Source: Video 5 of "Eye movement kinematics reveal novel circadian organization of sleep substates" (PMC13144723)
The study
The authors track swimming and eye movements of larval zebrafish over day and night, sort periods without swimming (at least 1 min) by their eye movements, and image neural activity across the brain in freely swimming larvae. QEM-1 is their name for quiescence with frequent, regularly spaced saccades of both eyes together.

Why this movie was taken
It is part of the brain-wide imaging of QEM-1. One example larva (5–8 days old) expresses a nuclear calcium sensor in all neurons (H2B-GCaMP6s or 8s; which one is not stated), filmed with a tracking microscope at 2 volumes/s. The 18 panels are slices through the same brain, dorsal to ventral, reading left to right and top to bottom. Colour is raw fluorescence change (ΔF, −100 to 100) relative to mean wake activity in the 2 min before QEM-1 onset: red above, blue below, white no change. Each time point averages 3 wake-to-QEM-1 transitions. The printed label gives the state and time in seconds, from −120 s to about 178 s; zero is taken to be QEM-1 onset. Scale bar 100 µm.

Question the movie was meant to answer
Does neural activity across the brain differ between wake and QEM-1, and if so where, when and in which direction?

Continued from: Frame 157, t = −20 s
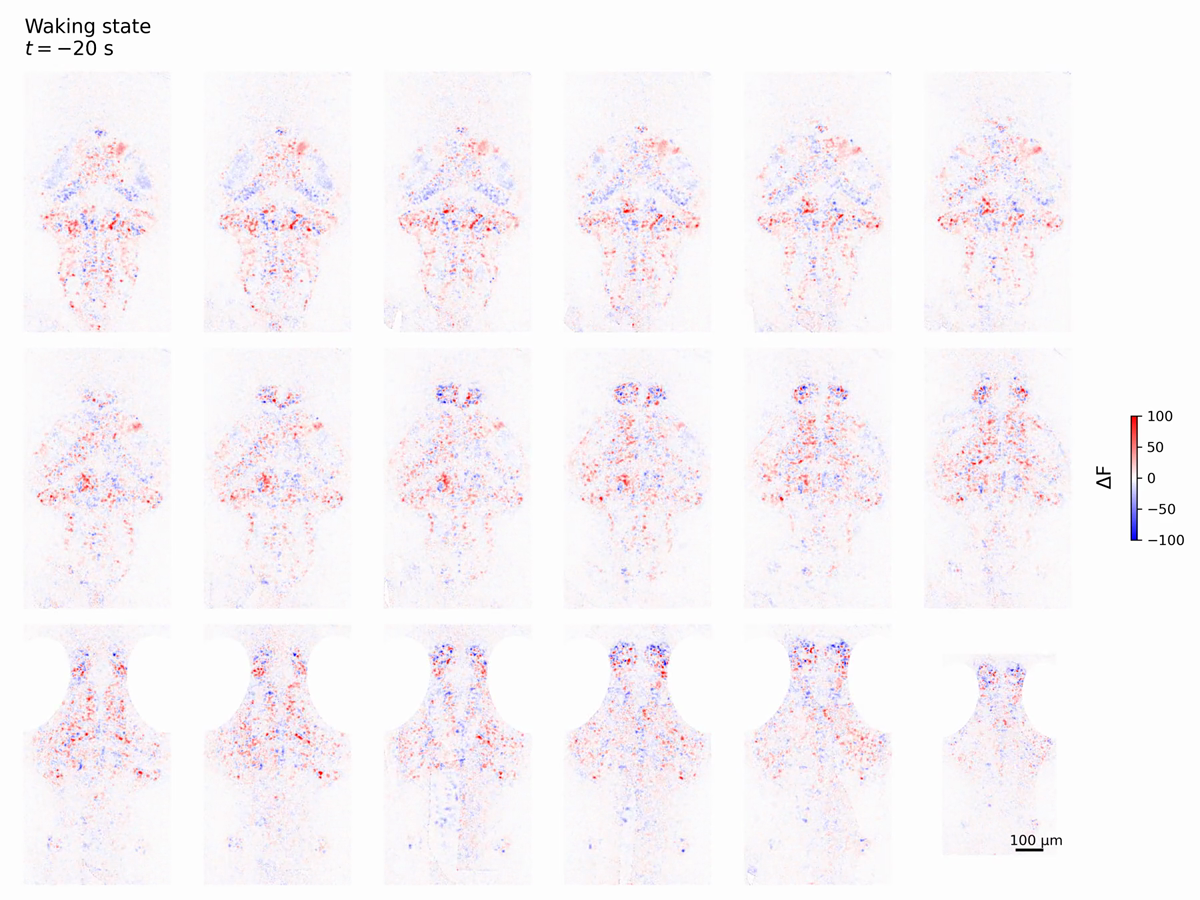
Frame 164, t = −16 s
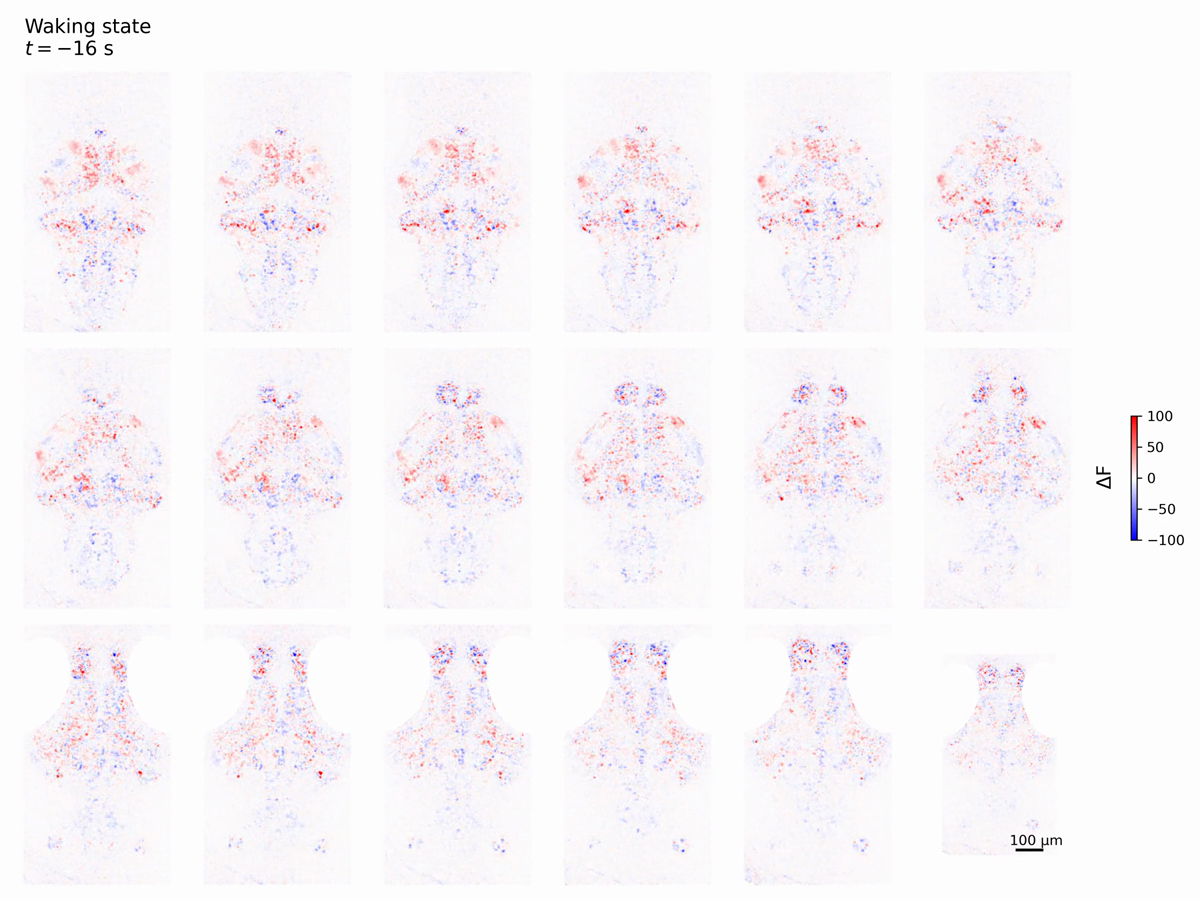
The awake larva's hindbrain falls quiet within about 4 s, probably because the last bout has ended without another following. Its dorsal columns fade by −18 s, lowest first near the midline and caudally, and by −16 s both sides lie below the waking average down to intermediate depths. Because that average includes swimming, "below" may mean only that swim-related firing is missing. A similar dip near −32 s reversed, so this one may too.

The tectum moves the other way. In the lobe opposite the rostral patch, a diffuse lateral patch appears by −18 s and the caudal-medial cell band recovers from below average to above; rostral cells beside the midline rise in both lobes. These rises rule out uniform dimming and suggest that visual or spontaneous tectal activity continues without hindbrain drive. The cerebellum splits, low medially but raised laterally, and the cluster in front of it weakens only slowly. Deep frontmost clusters partly recover.

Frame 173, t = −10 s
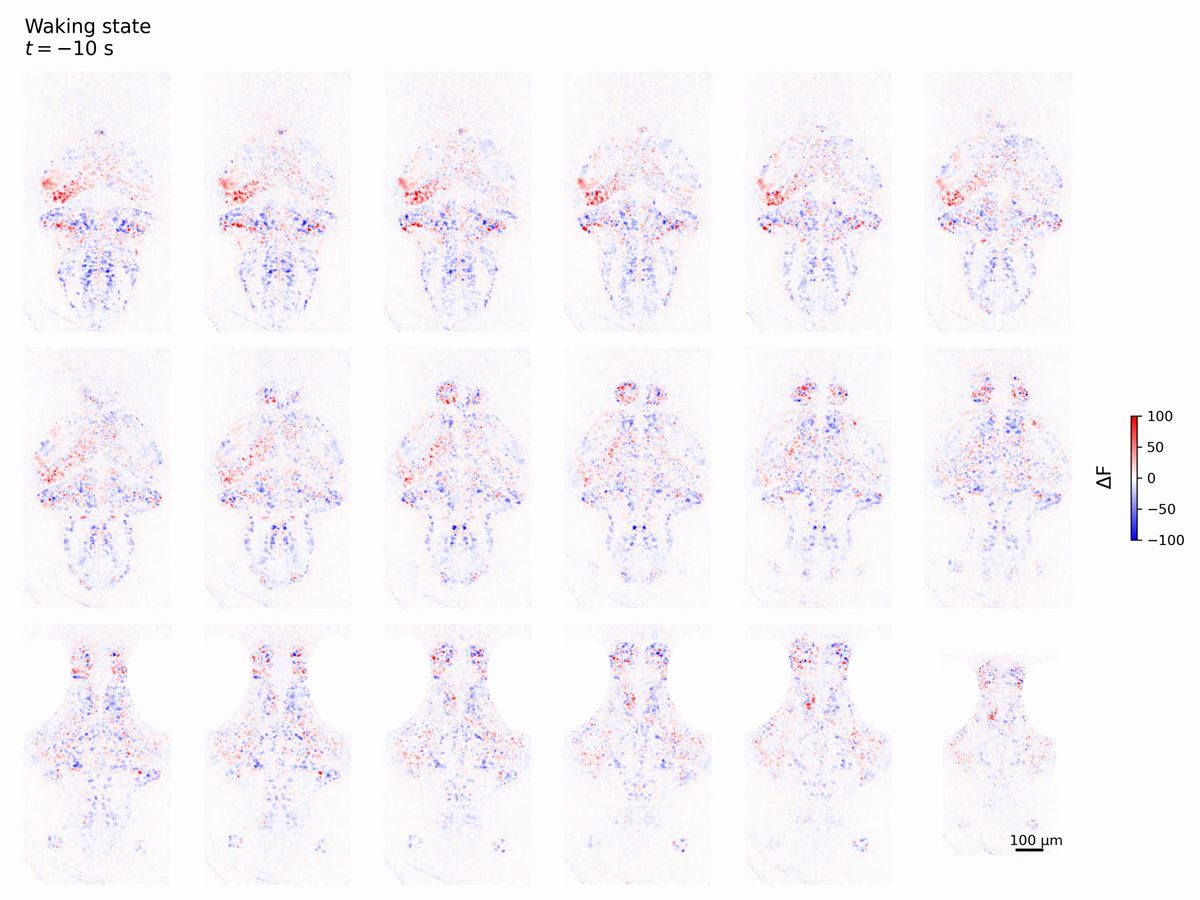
The awake larva's hindbrain keeps losing activity for another 6 s, probably because no new bout refreshes its slow nuclear calcium signal. The dorsal columns and lateral cell rows sink further below the waking average on both sides, and a discrete pair beside the midline at intermediate depth falls especially low. Those cells may normally be active in swimming, though their identity is unclear. The even, deepening fall differs from the lopsided episodes and could mark the approach to quiescence, but it is still relative to an average that includes swimming.

The tectum narrows its activity to one place. In the lobe with the lateral patch, caudolateral cells intensify by −14 s and stay high, while rostral midline cells and the opposite lobe fade; a stationary stimulus toward the rear of the visual field, or a spontaneous assembly, would fit. Medial cerebellum falls further, yet a lateral row on one side stays raised, so at least these cerebellar cells do not simply follow the hindbrain. A small one-sided ventral forebrain cluster also rises by −10 s.

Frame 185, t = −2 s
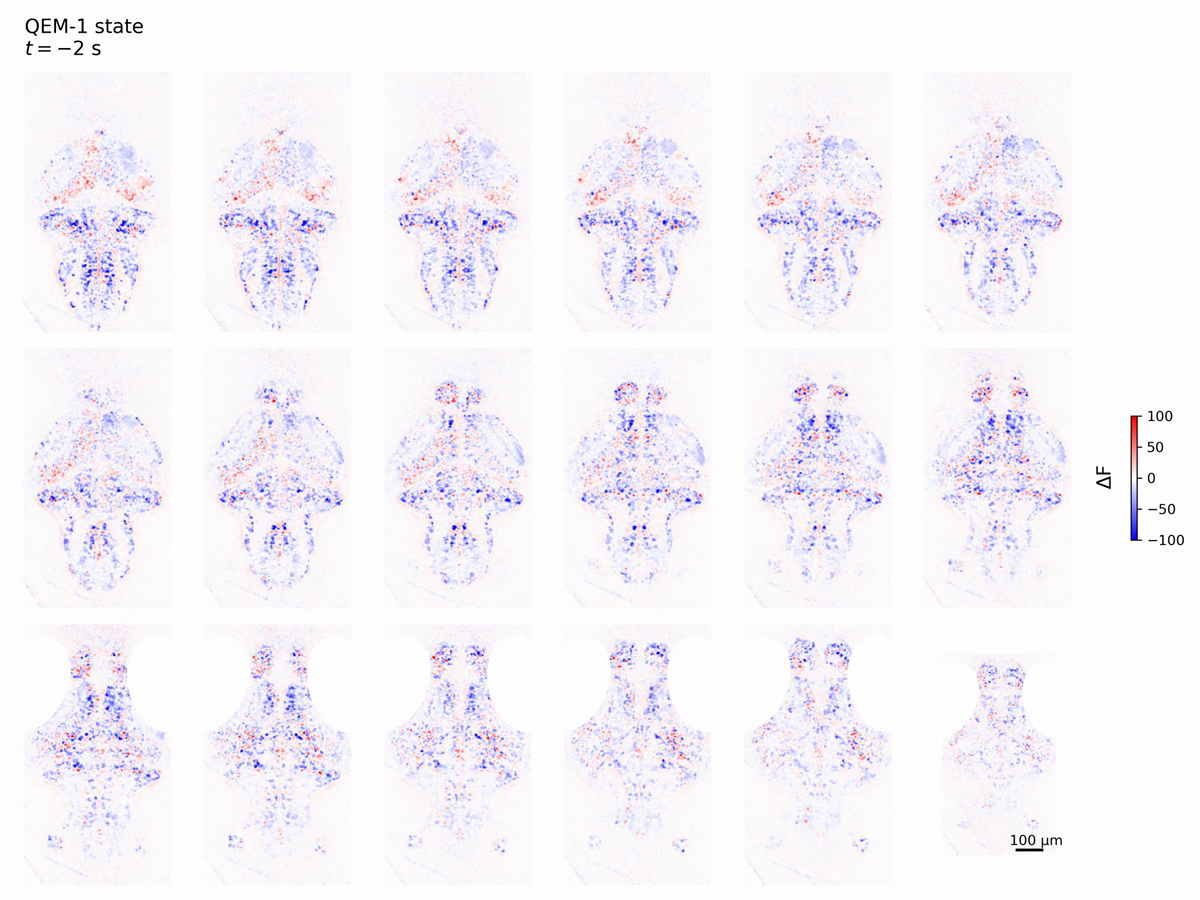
The larva enters QEM-1 as its quietening spreads from the hindbrain to the cerebellum and forebrain, probably because swim-related firing is no longer renewed. The label already changes at −2 s, so zero may not mark onset exactly. The lateral cerebellar row I had thought independent largely loses its raised signal by −6 s, and most of the cerebellum joins the hindbrain columns below average. Paired cell groups behind the frontmost clusters also fall on both sides by −6 s and stay low; the one-sided ventral forebrain cluster fades.

Deep midline brainstem cells move the opposite way. Lowest during the burst near −24 s, they cross their waking average near −8 s and climb steadily through the onset, as expected of neurons that are silenced by swimming or that suppress it. Other deep brainstem cells rise in a scatter, more on one side. In the tectum the caudolateral assembly weakens, but weaker caudal activity appears in the opposite lobe, whose rostral patch falls. The thin pale rise along the dorsal hindbrain midline is less trustworthy: a similar rim grows along the brain's outline as cells dim, so image processing could produce it.

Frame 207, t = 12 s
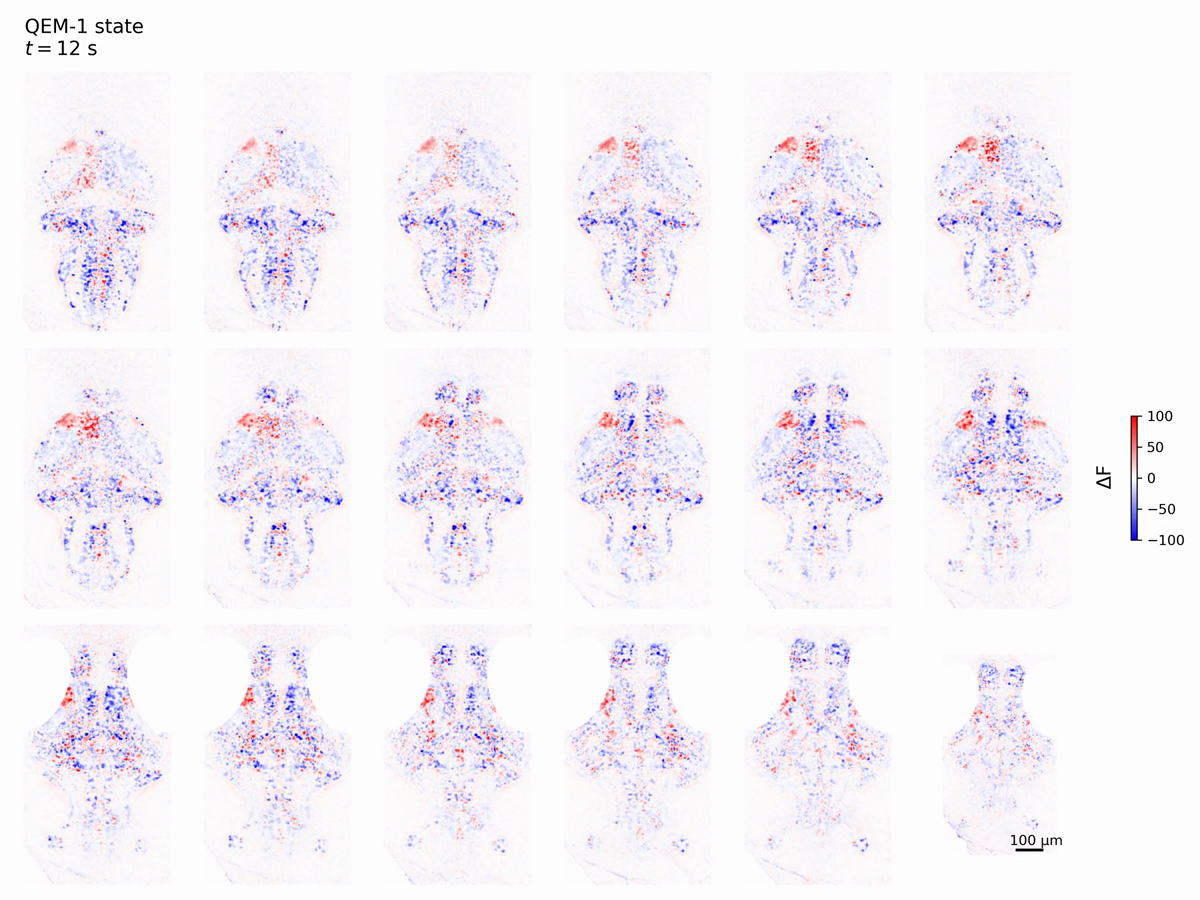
The larva holds its motor-related quiet into QEM-1, while its tectum abruptly becomes active in one place. The cerebellum, most hindbrain columns and the discrete intermediate-depth pair stay below average, suggesting sustained loss of swim-related drive, and deep midline brainstem cells reach a high plateau by about 6–8 s. The frontmost forebrain clusters, mixed at onset, fall further by about 8 s.

Tectal activity first persists in the caudal and medial cell bands of one lobe, with its caudolateral assembly fading. Between 10 and 12 s, that lobe's rostral neurons switch on strongly beside a diffuse rostrolateral patch, and the rise continues ventrally, probably into pretectal or thalamic visual areas. The other lobe gains a weaker deep rostral patch. At the same moment the cerebellum, hindbrain and paired forebrain groups regain about a quarter to a third of their loss without reaching their average. A frontal stimulus, a view shifted by a saccade, or a spontaneous assembly could cause this; a full swim-like burst is absent, though a twitch in one trial is possible.

By 12 s, discrete dorsal hindbrain cells beside the midline also rise, mainly on one side, after a ventral caudal hindbrain cluster on the same side rose from about 4 to 10 s. Saccade-related firing is possible, but untested here.

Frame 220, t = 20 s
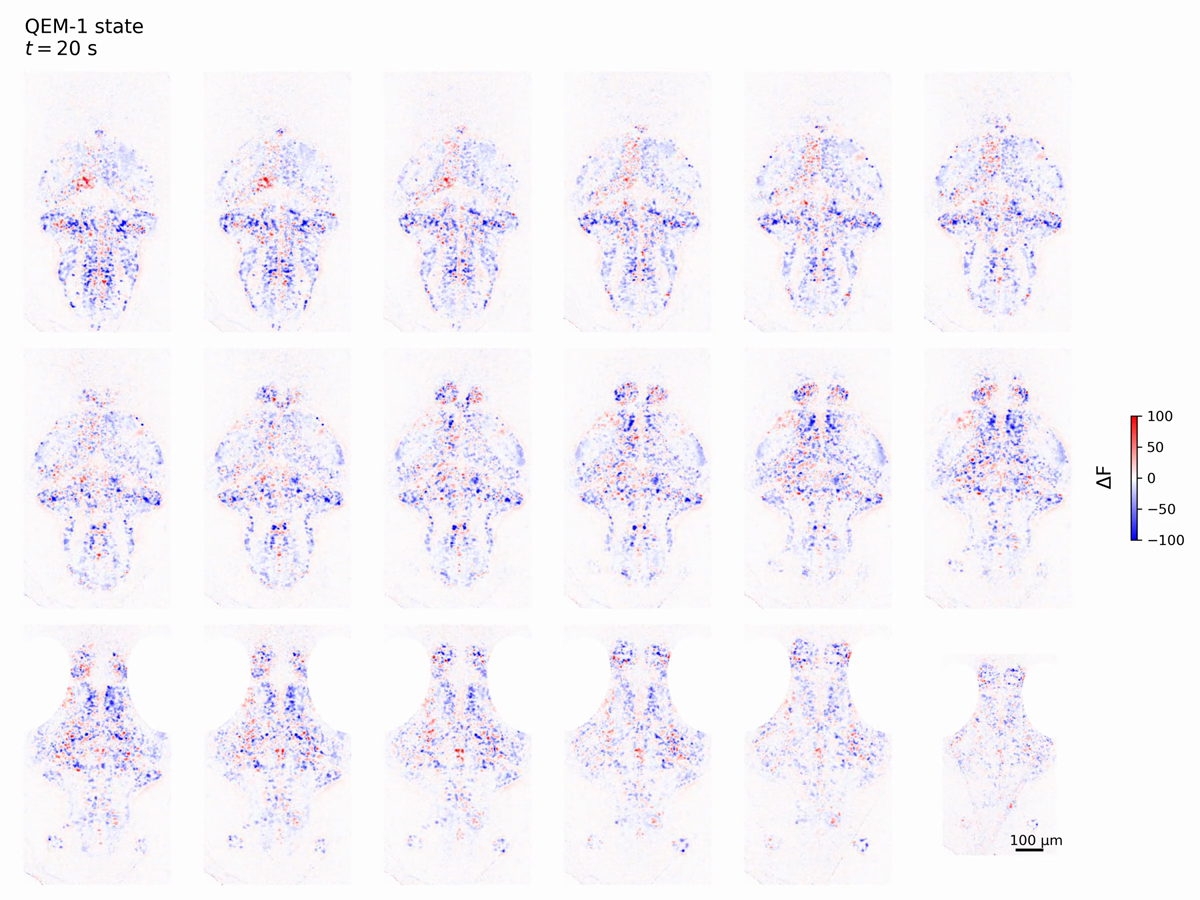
The larva stays in QEM-1 with its motor-related regions quiet, while one tectal assembly shuts off and its neighbour brightens. The rostral tectal neurons and their rostrolateral patch hold until about 14 s, then fade together over about 6 s, along with the probable pretectal or thalamic rise below them. Their firing has probably stopped, leaving the slow nuclear calcium signal to decay. A compact caudal-medial cluster in the same lobe's dorsal tectum, raised since about 2 s, brightens again between 18 and 20 s. It has no obvious matching lateral patch, so a spontaneous assembly is plausible; such assemblies persist without retinal input in other work (PMC6021757). A saccade-shifted view remains possible, but no swim-like hindbrain burst precedes it.

The brief partial rebound of cerebellum, hindbrain and paired forebrain groups ends by about 16–18 s, and the intermediate-depth pair stays low. Most dorsal hindbrain cells beside the midline lose their rise, but a caudal midline pair and the deep midline brainstem stay raised. The ventral caudal hindbrain cluster rises again by 20 s on the same side, with its partner silent. Some frontmost forebrain cells recover on both sides, but the paired groups behind them stay low, so forebrain quieting is selective.

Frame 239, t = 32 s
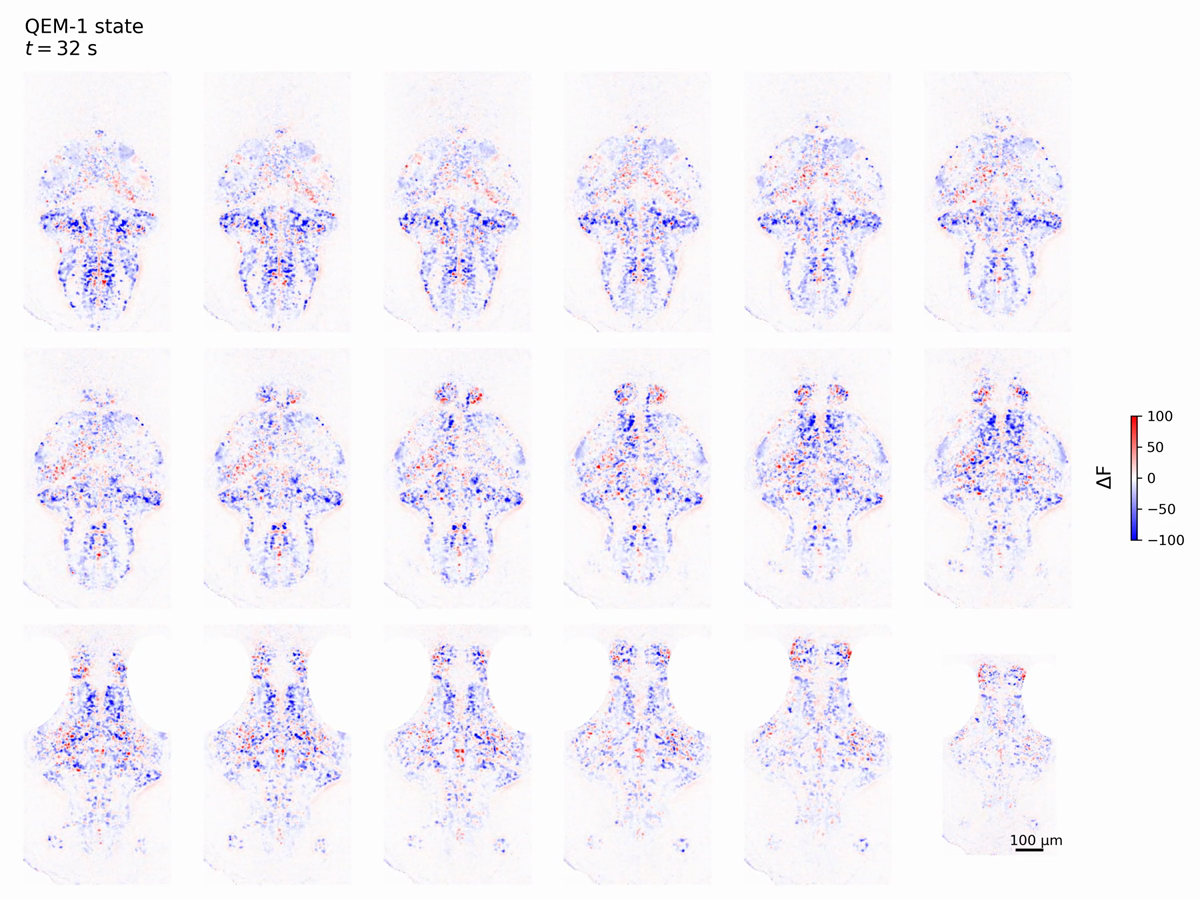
The larva's tectum passes activity between its two lobes while swim-related regions become quieter still, so tectal switching does not need a bout and my wake-time link between bouts and new tectal patterns weakens. The caudal-medial cluster fades by about 24–26 s, consistent with firing that has stopped, as a diffuse lateral patch appears briefly in the same lobe. The opposite lobe then activates medial cells and a diffuse rostrolateral patch together, peaking near 28 s and fading by 32 s to a weaker caudal cell band. Visual input shifted by saccades or spontaneous assemblies could do this; three trials need not share saccade timing. Deeper in the first lobe, caudolateral cells rise from 26 s and persist, spreading medially.

The cerebellum and dorsal hindbrain sink further, with the cerebellum's loss about half as large again as at onset, while deep midline brainstem cells remain raised. A loss that keeps growing this long after the last burst is slower than simple calcium decay, so other input to these cells is probably withdrawn as well. The ventral caudal hindbrain cluster fades by about 32 s. Frontmost forebrain clusters recover partly, including their ventral parts on both sides, but the paired groups behind stay low. Deepening motor quiet thus coexists with changing sensory and forebrain activity.

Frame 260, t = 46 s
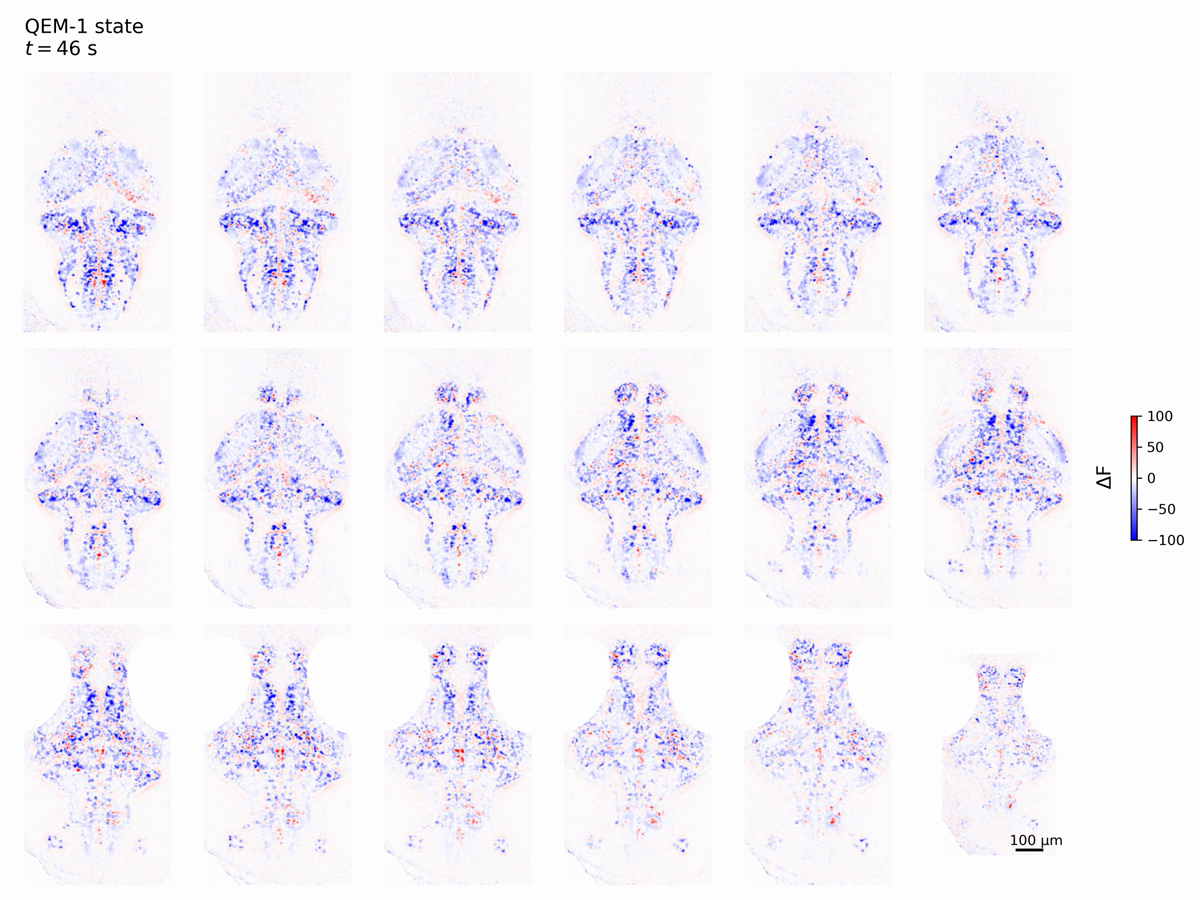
The larva's motor-related quiet holds past 40 s, and most of its tectum and frontmost forebrain now quieten too, so QEM-1 still has activity but it is sparser and more local. In the first lobe the deep caudolateral cells weaken by about 40 s. Medial cells beside a diffuse rostrolateral patch peak near 36 s, then weaken. By 46 s activity has moved to the opposite lobe, as a dorsal caudolateral group and a separate deep rostral patch. This continued switching between lobes without a swim-like burst fits spontaneous assemblies or saccade-shifted views.

The frontmost clusters, one side raised until about 36 s, fall on both sides, including ventrally, so their recovery was temporary. The paired groups behind stay low throughout.

Deep midline brainstem cells remain raised. In the ventral caudal hindbrain, activity changes sides: the cluster on the side opposite the earlier one is weakly raised from about 36 to 42 s, then falls as the first side switches on at 44–46 s, across several depths. In other work, ventral rhombomeres 5–6 (abducens) and rhombomeres 7–8 hold neurons active when the eyes look to their own side (PMC8260785), so gaze-holding neurons could alternate like this; the identity remains a guess.

